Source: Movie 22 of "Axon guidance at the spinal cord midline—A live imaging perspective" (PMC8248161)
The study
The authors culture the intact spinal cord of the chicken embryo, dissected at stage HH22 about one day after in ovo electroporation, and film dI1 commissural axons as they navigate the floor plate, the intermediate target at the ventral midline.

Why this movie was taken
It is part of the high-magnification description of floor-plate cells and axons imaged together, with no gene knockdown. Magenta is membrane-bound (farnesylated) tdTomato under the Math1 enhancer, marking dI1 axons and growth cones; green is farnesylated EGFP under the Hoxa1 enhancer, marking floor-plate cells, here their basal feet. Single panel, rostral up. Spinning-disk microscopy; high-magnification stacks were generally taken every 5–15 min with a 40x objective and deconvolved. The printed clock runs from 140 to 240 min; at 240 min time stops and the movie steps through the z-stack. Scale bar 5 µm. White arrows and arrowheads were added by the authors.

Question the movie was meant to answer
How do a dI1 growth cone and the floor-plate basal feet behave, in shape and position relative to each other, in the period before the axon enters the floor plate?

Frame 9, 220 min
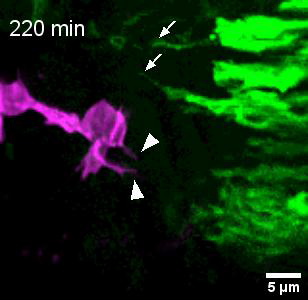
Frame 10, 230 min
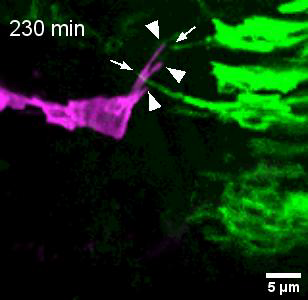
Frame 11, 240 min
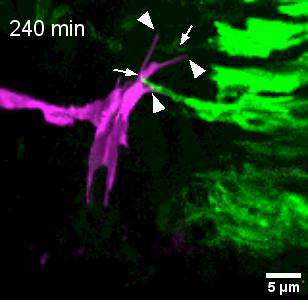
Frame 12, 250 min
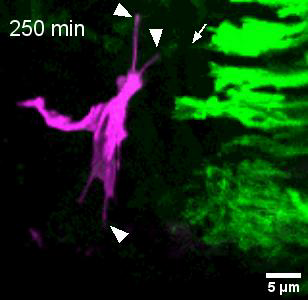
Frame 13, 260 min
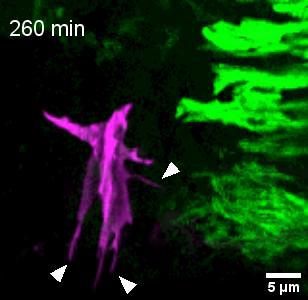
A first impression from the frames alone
Foot process and growth-cone arm withdraw together after their only well-supported contact. Seen: at 230-240 min the growth cone's filopodia and then a thick arm overlap the foot's slender process. By 250 min the foot has lost about 5 µm of process and ends bluntly, while the arm has shrunk back about 3 µm to a club, leaving a gap of roughly 5-6 µm. The notes' reading of the z-steps supports contact at 240 min. Inference: contact may trigger repulsion in both cells, including the floor-plate cell, which is usually treated as the signalling partner rather than a responder. Coincident spontaneous retraction is the main alternative. This is one event at 10-min sampling.

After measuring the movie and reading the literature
Floor-plate process and growth-cone arm separate after touching
In one filmed encounter a thin floor-plate process touched an arriving nerve growth cone and was gone ten minutes later, but similar processes vanish as fast with no labelled axon touching them, so contact cannot be called the cause.

The decisive test is missing: many touched and untouched processes filmed fast enough to see which partner moves first, with a perturbation. This movie holds one encounter, and the substitutes I could run came out against a contact effect.

What is seen is a real separation. A slender process from a lateral floor-plate foot meets a dI1 growth cone at 230-240 min. At 240 min they adjoin at 37.5-39 µm depth in 1.5 µm steps, which is adjacency at optical resolution. By 250 min the process has lost about 4.5 µm, leaving a 5 µm gap with no faint remnant. Missing focal planes are unlikely. The replay is an exact copy, so n is one.

'Together' is only partly right. At 250 min the medial filopodium has shortened and the arm ends in a club, but the rostral filopodium is longer and the arm leaves only by 260 min. Two caudal arms already existed at 240 min, and the overlap was present for two frames without recoil.

The base rate argues for ordinary turnover. In Movie 18, without an axon label, 5 of 7 long foot processes picked out by eye shortened strongly or vanished within 5-10 min. In the main movie the same foot lost a thin process of about 4 µm at 140-150 min with the labelled growth cone several µm away. Of two close approaches, only one was followed by withdrawal: at 190 min a filopodium came within 0.9-1.2 µm in projection and the foot's process was longer by 210 min.

Evidence on the other side: 2 of those 7 processes persisted for 20 min or more; the touched foot had shown a process for about 80 min and then none for 70 min; unlabelled axons may touch Movie 18 feet; the depth at 190 min is unknown; and the neighbouring foot's fading is measured against a noisy background. These keep contact-induced withdrawal possible for this one foot, but a general decline of probing, also visible in Movie 18, fits as well.

The paper reports the contact, shows it in Figure 11k up to 240 min and draws it in Figure 13b, with no withdrawal. The nearest tested precedent for glial retraction on contact is zebrafish oligodendrocyte progenitors meeting exit-point glia. What is left as new is a single described separation.

I commit to ordinary protrusion turnover at about 75%, and mutual repulsion at about 10%. Cause, order within ten minutes and mechanism are untested.

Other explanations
A. Contact-triggered repulsion of both cells (about 10%). For: 1 of 1 z-supported contacts was followed by foot withdrawal, with no regrowth for 70 min, and the arm left by 260 min. Against: overlap persisted from 230 to 240 min without recoil; 1 of 2 approach episodes (190 min, 0.9-1.2 µm in projection) was followed by the foot's process still present and longer by 210 min; the rostral filopodium did not shorten at 250 min; the growth cone later entered another foot cluster (frames 15-19).

B. One-sided response or mechanical release (about 8%). For: caudal arms already present at 240 min; arm lost one frame after the foot process. Against: no stretching or bending of the process is resolved.

C. Focus, z-window, drift, bleaching or codec loss (about 4%). For: small positional jump at 240-250 min, saturated and bleach-corrected display. Against: z-window test, foot body still present, loss lasts to 320 min.

D. General decline of foot probing with time or light exposure (about 3% alone, may contribute). For: Movie 18 side protrusions also fall, from about 390-1040 px up to 65 min to about 65-480 px later. Against: here the loss falls within one interval.

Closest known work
Nearest: PMC8248161 (opened, source). Same movie and same contact; the withdrawal after 240 min is not described in the passages read nor shown in Figures 11k or 13b. What is left as new is one described separation, without a cause.

PMC4181976 (opened in passages): zebrafish oligodendrocyte progenitor processes retract on contact with motor exit point glia, with ablation controls. Same kind of event; differs in being glia-glia, repeated and tested.

PMC7775108 (opened in passages): floor-plate basal processes carry Slit-C and contact keeps commissural axons straight. Same cells; in the passages read it concerns the axon's response, not glial retraction.

PMC7076157 (opened in passages): review of glia-growth cone contact; cites astrocyte and neuron microspikes that continually protrude and retract. No floor-plate process retraction in the passages read.

PMC4568937, PMC6546932, PMC5550979: search results only, not opened; Eph-ephrin precedents.

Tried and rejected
Second event in the replay: rejected, frames identical.
Lost z planes: not supported.
Faint residual process: none.
190-min approach: the strict mask gave 5.2 µm; rerun at lower thresholds gave 0.9-1.2 µm, so the approach is real in projection.
Movie 23 as another encounter: growth cone already among dense feet, no process can be isolated.
Automatic protrusion length in Movie 18: misses thin detached processes (reads 0.7 µm at 100 min, where about 6 µm is visible), so the base rate was counted by eye.
Literature: seven searches found no report of floor-plate process withdrawal on growth-cone contact.

